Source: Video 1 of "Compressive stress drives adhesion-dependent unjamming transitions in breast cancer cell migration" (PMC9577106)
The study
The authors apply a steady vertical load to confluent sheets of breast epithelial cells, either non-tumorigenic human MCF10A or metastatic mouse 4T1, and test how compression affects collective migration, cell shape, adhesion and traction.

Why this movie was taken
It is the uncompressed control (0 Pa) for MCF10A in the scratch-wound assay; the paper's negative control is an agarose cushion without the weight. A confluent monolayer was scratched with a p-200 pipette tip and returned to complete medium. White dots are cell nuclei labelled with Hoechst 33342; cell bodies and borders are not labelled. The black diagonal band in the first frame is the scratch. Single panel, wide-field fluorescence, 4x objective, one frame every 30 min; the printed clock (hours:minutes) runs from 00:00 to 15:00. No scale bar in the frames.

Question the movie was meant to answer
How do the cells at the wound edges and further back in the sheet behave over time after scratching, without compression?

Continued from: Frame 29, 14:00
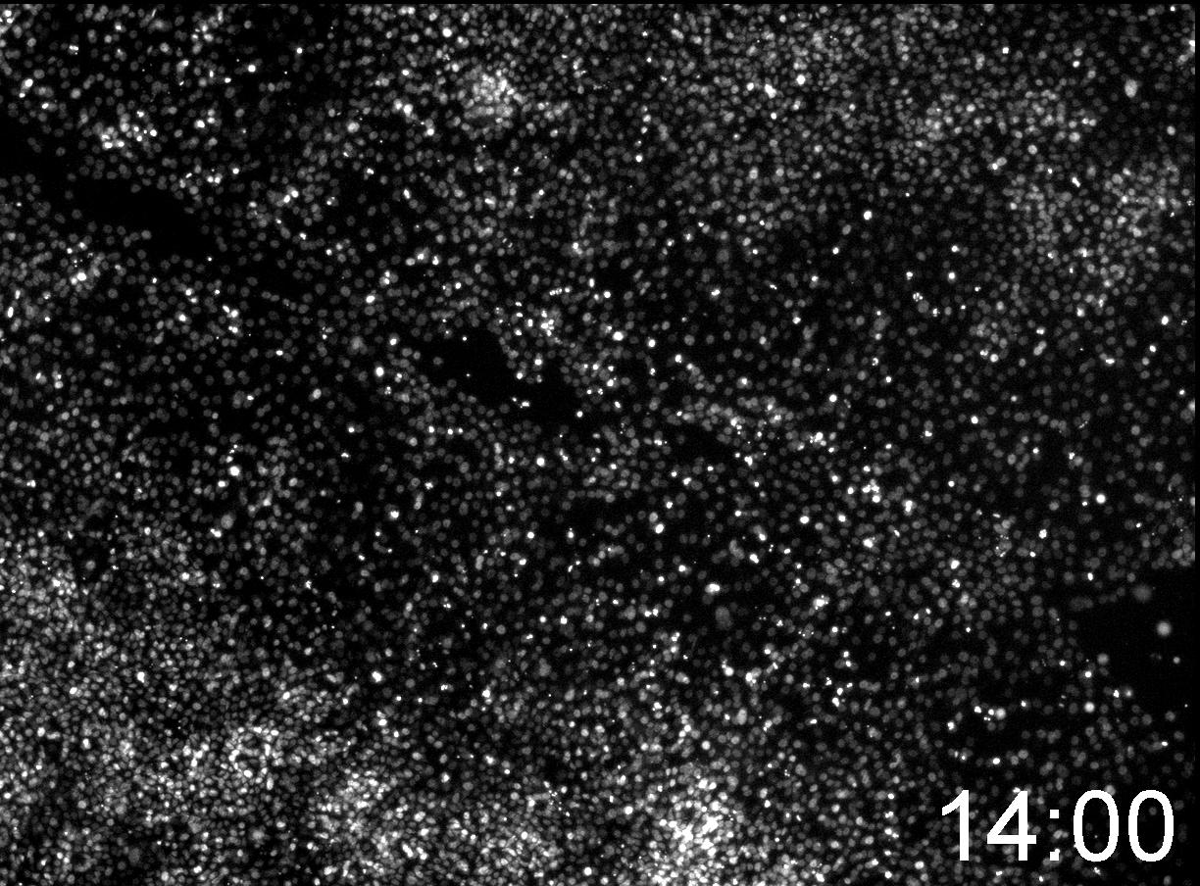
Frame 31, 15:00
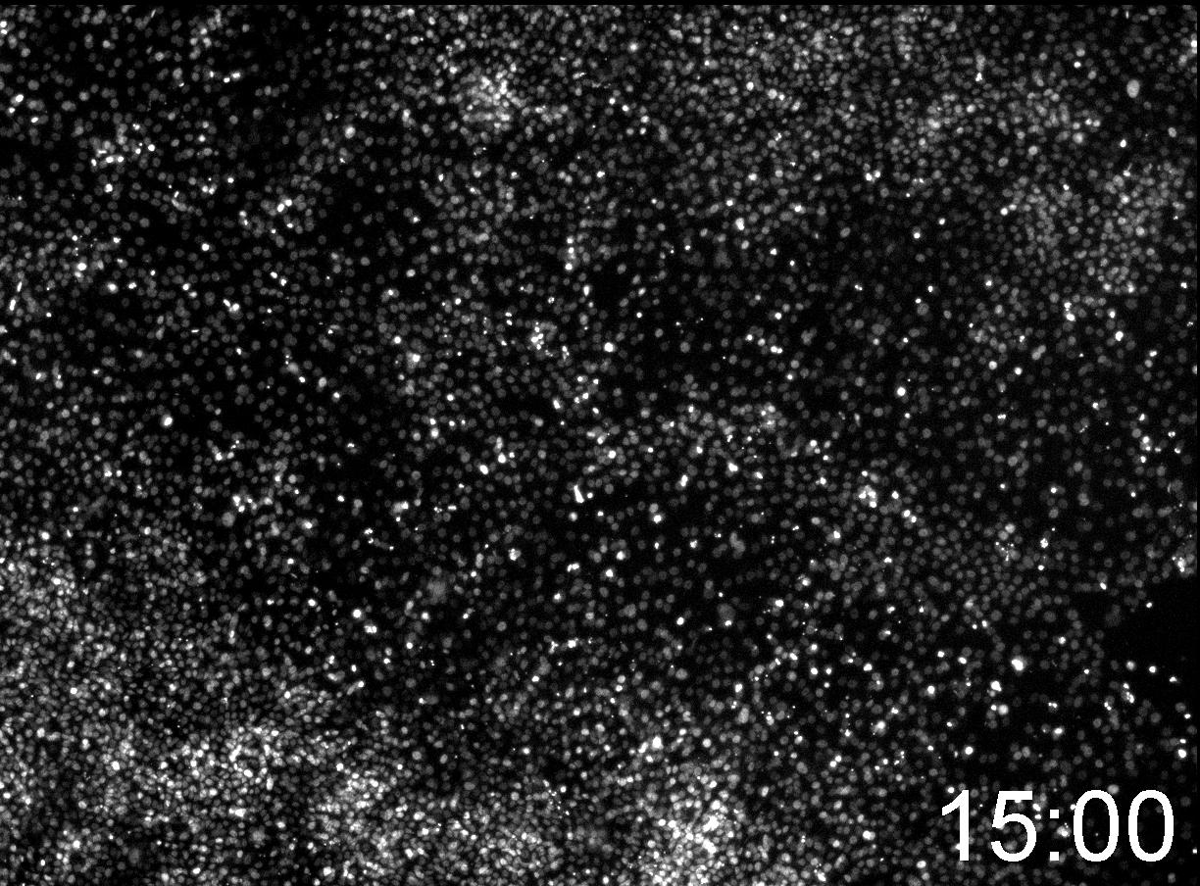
The sheet has almost restored continuity: the remaining holes are filling from their margins, and the enclosed bay seals. That bay narrows by 14:30 and is filled with nuclei by 15:00. The long channel at the end farthest from the clock closes over the same hour, leaving only a small dark remnant at the field edge. The similar pace in the enclosed hole and the open-ended channel suggests a shared mechanism, probably crawling and spreading, rather than a purse-string acting only in the bay, though an actin cable could still assist. The opening nearest the clock shrinks but persists, because the upper margin beside it lagged from about 08:00 onward.

Healed stretches stay evenly but sparsely nucleated, with no visible pile-up. Cells beside the oldest seam still converge, but at roughly half their speed before contact, so they brake gradually rather than stopping on contact; Hoechst cannot show new junctions. Deep lower crowded patches still hold their places, so density has not evened out. Without compression, closure over 15 hours has come mainly from cohesive advance and spreading within about fifteen rows of the wound. The lower sheet beyond that barely moved, while deep upper cells toward the clock ended up to nine nuclear widths from their start, mostly away from the wound.

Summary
MCF10A cells reseal a scratched epithelium as a connected sheet. Scratching removes contacts on one side of the edge cells, which then probably crawl into free space; E-cadherin junctions and integrin traction, known from other work and not visible with Hoechst, probably transmit their pull. Until 02:00 the edges gained only about one nuclear width as intact cells closed up on and passed damaged ones, although cells three to eight rows back already moved about one and a half. Broad bulges appeared on the lower margin by 04:00, their notches filled by 06:00, and the upper margin nearly matched this pace by 08:00. Closure sped up: about 12% of the open area disappeared in the first four hours, a further quarter of the starting area by 08:00 and almost 40% more by 12:00, leaving about a quarter. The fronts first met near 13:00, an enclosed bay sealed by 15:00, and only an opening near the clock and a small remnant at the far field edge remained. The cell-covered area grew by about 60% while counted nuclei rose by only about a fifth, and the healed zone ended at little over half the density of the deep lower sheet, so spreading probably supplied most of the cover and division some of it.

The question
The movie answers the edge part clearly. Both margins advance together as continuous fronts, accelerate, and join without obvious pile-up (04:00, 08:00, 12:00, 15:00); only a blunt knot, visible from about 10:00, resembles a finger. Cells beside the seam slow to about half speed over the hour and a half after contact rather than stopping at once. It also answers much of the deeper part. Movement toward the wound starts within the first hour, weakens rearward and fades at about fifteen rows; cells five to eight rows back keep a nearly steady pace of one to two nuclear widths per two hours throughout. Crowded patches deep in the lower sheet stay put from 00:00 to 15:00, whereas parts of the deep upper sheet move. Nuclei in one field cannot show protrusions or junction state, or cleanly separate spreading from division.

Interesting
First, the margins speed up four- to fivefold by 12:00, yet cells five to eight rows back hardly do. The acceleration therefore lies mainly in the front rows, which stretch ahead of those behind. Damaged cells fringing the cut may also have hidden some early advance. Front cells may need time to polarise and build adhesions; warming or recovery from scratching could contribute. The acceleration is clear, its cause uncertain. Test by tracking nuclei with live actin and ERK reporters, with and without EGFR inhibition.

Second, a deep upper patch and a large bright nucleus near it, toward the clock side, drift up to about nine nuclear widths, toward the clock side and away from the wound, fastest in the first six hours, while another upper patch moves gapward by about four and lower patches stay still. Uniform stage drift cannot explain this. Rows about eight to twelve back on that side move less than elsewhere until 08:00, as expected if opposing tissue flow holds them back. The adjacent margin, whose gap was not clearly wider initially, lags most after 08:00, when the drift is fading, so the flow alone does not explain the late opening. I am confident of the drift, unsure of the link. Test with larger fields and traction microscopy.

Third, small bright nuclei are scattered through the healed sheet at 12:00 and 15:00. Roughly 40% have no bright nucleus nearby half an hour later, so many are probably transient: loose cells drifting over or settling on the sheet. Others could be mitotic, dying or extruded; confidence is low. Test with phospho-histone H3, cleaved caspase-3 and confocal imaging, including a low-light control for Hoechst phototoxicity.

